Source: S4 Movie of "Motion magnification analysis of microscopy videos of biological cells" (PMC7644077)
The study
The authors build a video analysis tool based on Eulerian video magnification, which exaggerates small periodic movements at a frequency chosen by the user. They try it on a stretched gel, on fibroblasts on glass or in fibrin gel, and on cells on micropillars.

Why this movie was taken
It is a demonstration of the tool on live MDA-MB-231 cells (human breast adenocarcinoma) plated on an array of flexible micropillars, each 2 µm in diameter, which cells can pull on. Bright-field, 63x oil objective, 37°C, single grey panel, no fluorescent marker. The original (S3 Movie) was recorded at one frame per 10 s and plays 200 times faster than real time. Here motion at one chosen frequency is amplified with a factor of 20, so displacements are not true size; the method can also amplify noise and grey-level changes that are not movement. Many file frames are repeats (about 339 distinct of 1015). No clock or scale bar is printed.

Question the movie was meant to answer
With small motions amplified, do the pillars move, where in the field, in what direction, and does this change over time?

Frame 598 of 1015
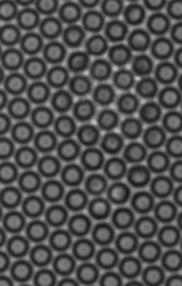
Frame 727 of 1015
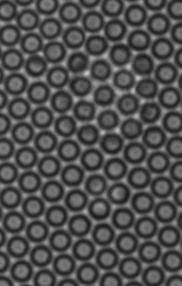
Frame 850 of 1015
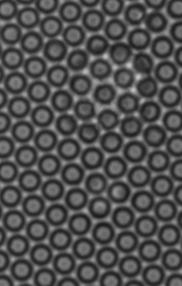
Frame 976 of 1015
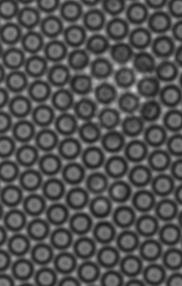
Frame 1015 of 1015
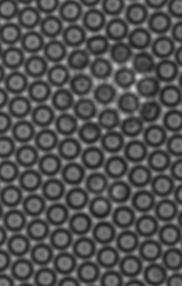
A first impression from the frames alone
A contact passes from post to post, bending each in turn along the margin. Seen: shading appears on an outlying upper-right top (frames 783 to 850), then on the top below it (about 899), then on the far-right rim top (928 to 986), which clears by the end. Notes: each post bends about 0.15 to 0.2 µm while shaded, up and leftward and not toward the cell centre; the first two recover once the shading leaves. Inference: an adhesive process grips and releases posts in sequence while tension stays on it. The pull direction along the margin is odd for a simple retracting filopodium. It fits better with a process running along the edge or with a neighbour above the field. Drifting debris does not explain directed bending with recovery.

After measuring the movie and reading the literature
Outlying posts bend one after another
Beside one breast cancer cell, four neighbouring flexible posts darken, shift by about 0.1 to 0.2 micrometres and return one after another over about 14 minutes, but similar single-post events occur all round this cell, so a travelling contact is possible and not shown.

Tests that could not be run come first: no membrane dye, wider field, cell-free or fixed pillar movie is available, so the cause and owner of the contact are untested. This is one chain in one cell.

A spread MDA-MB-231 cell sits on flexible posts. The first reader saw shading pass along posts outside its upper-right margin, bending each in turn. I checked this in unamplified S3, the same recording 24 file frames ahead of S4.

The observation holds. Four of four neighbouring posts darken and shift in order, with onsets at 731, 783, 851 and 871 and peaks of 1.1, 2.0, 2.3 and 1.5 pixels against 0.05 pixel noise. That is 0.11-0.23 µm at an inferred 0.1 µm per pixel. All four return, including the last, which S4 ends too soon to show. Fits to the unshaded half of each ring keep about 55-100% of the shift, and artificial shading of blank posts makes almost none. Inner-edge fits give about half, so the true size is uncertain. Shading and shift start together, so shading may be partly the look of a leaning post (inference).

Whether one contact travels is unsettled. No process is visible between posts, and 58 events occur on 30 posts around this cell. A loose time shuffle gives chains of four or more in 92% of runs, and a stricter hand-off rule in 77-81%. Only when large shifts and a shared direction are both required does the chain stand out, at 4.8-8.8%, and that rule was set after seeing the chain.

The direction is not special. Thirty of 32 outlying events shift upward, including 16 of 16 above the cell centre. Inward pull plus a constant up-left bias fits as well as an anchor above the field, though neither tightly. A neighbour or an edge-running process is therefore not needed, and not excluded. Some rim posts move down, toward the cell, so the bias is not the whole signal.

The authors say only posts under cells oscillate, that the moving population changes, and that waves pass along posts. They do not track posts. Their two pillar spectra could be read only as captions. Nearest in print are filopodia that move sideways along the edge (PMC2910478), with hand-over-hand pulling (PMC5668372) and minute-scale tip adhesion (PMC6689027).

I conclude that brief contacts with posts beyond the visible margin are likely, and of a known kind. What may be new is their orderly sequence over four uncovered posts, seen once.

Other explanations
1. One stepping adhesive process of this cell (33%). For: overlapping hand-off; strict shuffle 4.8-8.8%; four pull lines meet at about (2,119), rms 2.9 degrees, but with 2 free parameters for 4 angles. Against: no process seen; looser shuffles 25-92%.
2. Neighbour cell beyond the top or right edge (12%). For: fitted convergence above the field; right-edge post changes from 857. Against: constant bias fits equally well; posts below the cell point inward (median 13 degrees, 16 events); no second cell seen.
3. Mainly optical image shift from membrane or a particle on the post, little true bending (10%; as a contributor more likely). For: near-common direction; 94% of 32 events darken; shading and shift not separable in time; inner-edge shift is about half the ring-minimum shift. Against: unshaded half still moves; top rim posts move down by up to 1.48 px.
4. Drifting debris or other (5%). No free particle seen; cell-free array not available.
Amplification as the source is excluded by S3.

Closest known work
Nearest: PMC2910478 (passages read): filopodia moving sideways along the leading edge, in one cell clockwise. Same: lateral motion at the margin. Different: no posts, no deflection measured. Left as new: sequential deflection and recovery of uncovered posts, in one cell, cause unseen.
PMC7644077 (source, opened): same cell, waves along posts and changing populations, not this chain.
PMC5668372 (passages read): hand-over-hand filopodial pulling on fibrin fibres, toward the cell.
PMC6689027 (passages read): filopodia tips on trapped beads, minute-scale 3-5 pN force peaks and detachment.
PMC8960877, PMC8253861: openings in search results only (filopodia rotating and pulling; glioma cells on submicron pillars).
Seven searches of titles and abstracts found no paper with this sequence; that is weak evidence of absence.

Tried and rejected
- First full tracking run gave no result; rewritten.
- Lattice-based absolute displacement: 0.8-1 px offset at quiet right-side posts, so pre-event position was used.
- Cell centre as pull origin of the chain: P1-P3 are 91-121 degrees off inward.
- Off-field anchor as proof of a neighbour: constant bias fits as well.
- Early S3 frames excluded: large false excursions from focus and cell arrival.
- Loose chain search: observed 6, shuffled mean 3.95, 92% with at least one; it excluded P4 by its distance cut, so I reran it with P4 and hand-off limits.
- Not runnable: membrane dye, wider field, cell-free or fixed array, rotated array for optical bias.

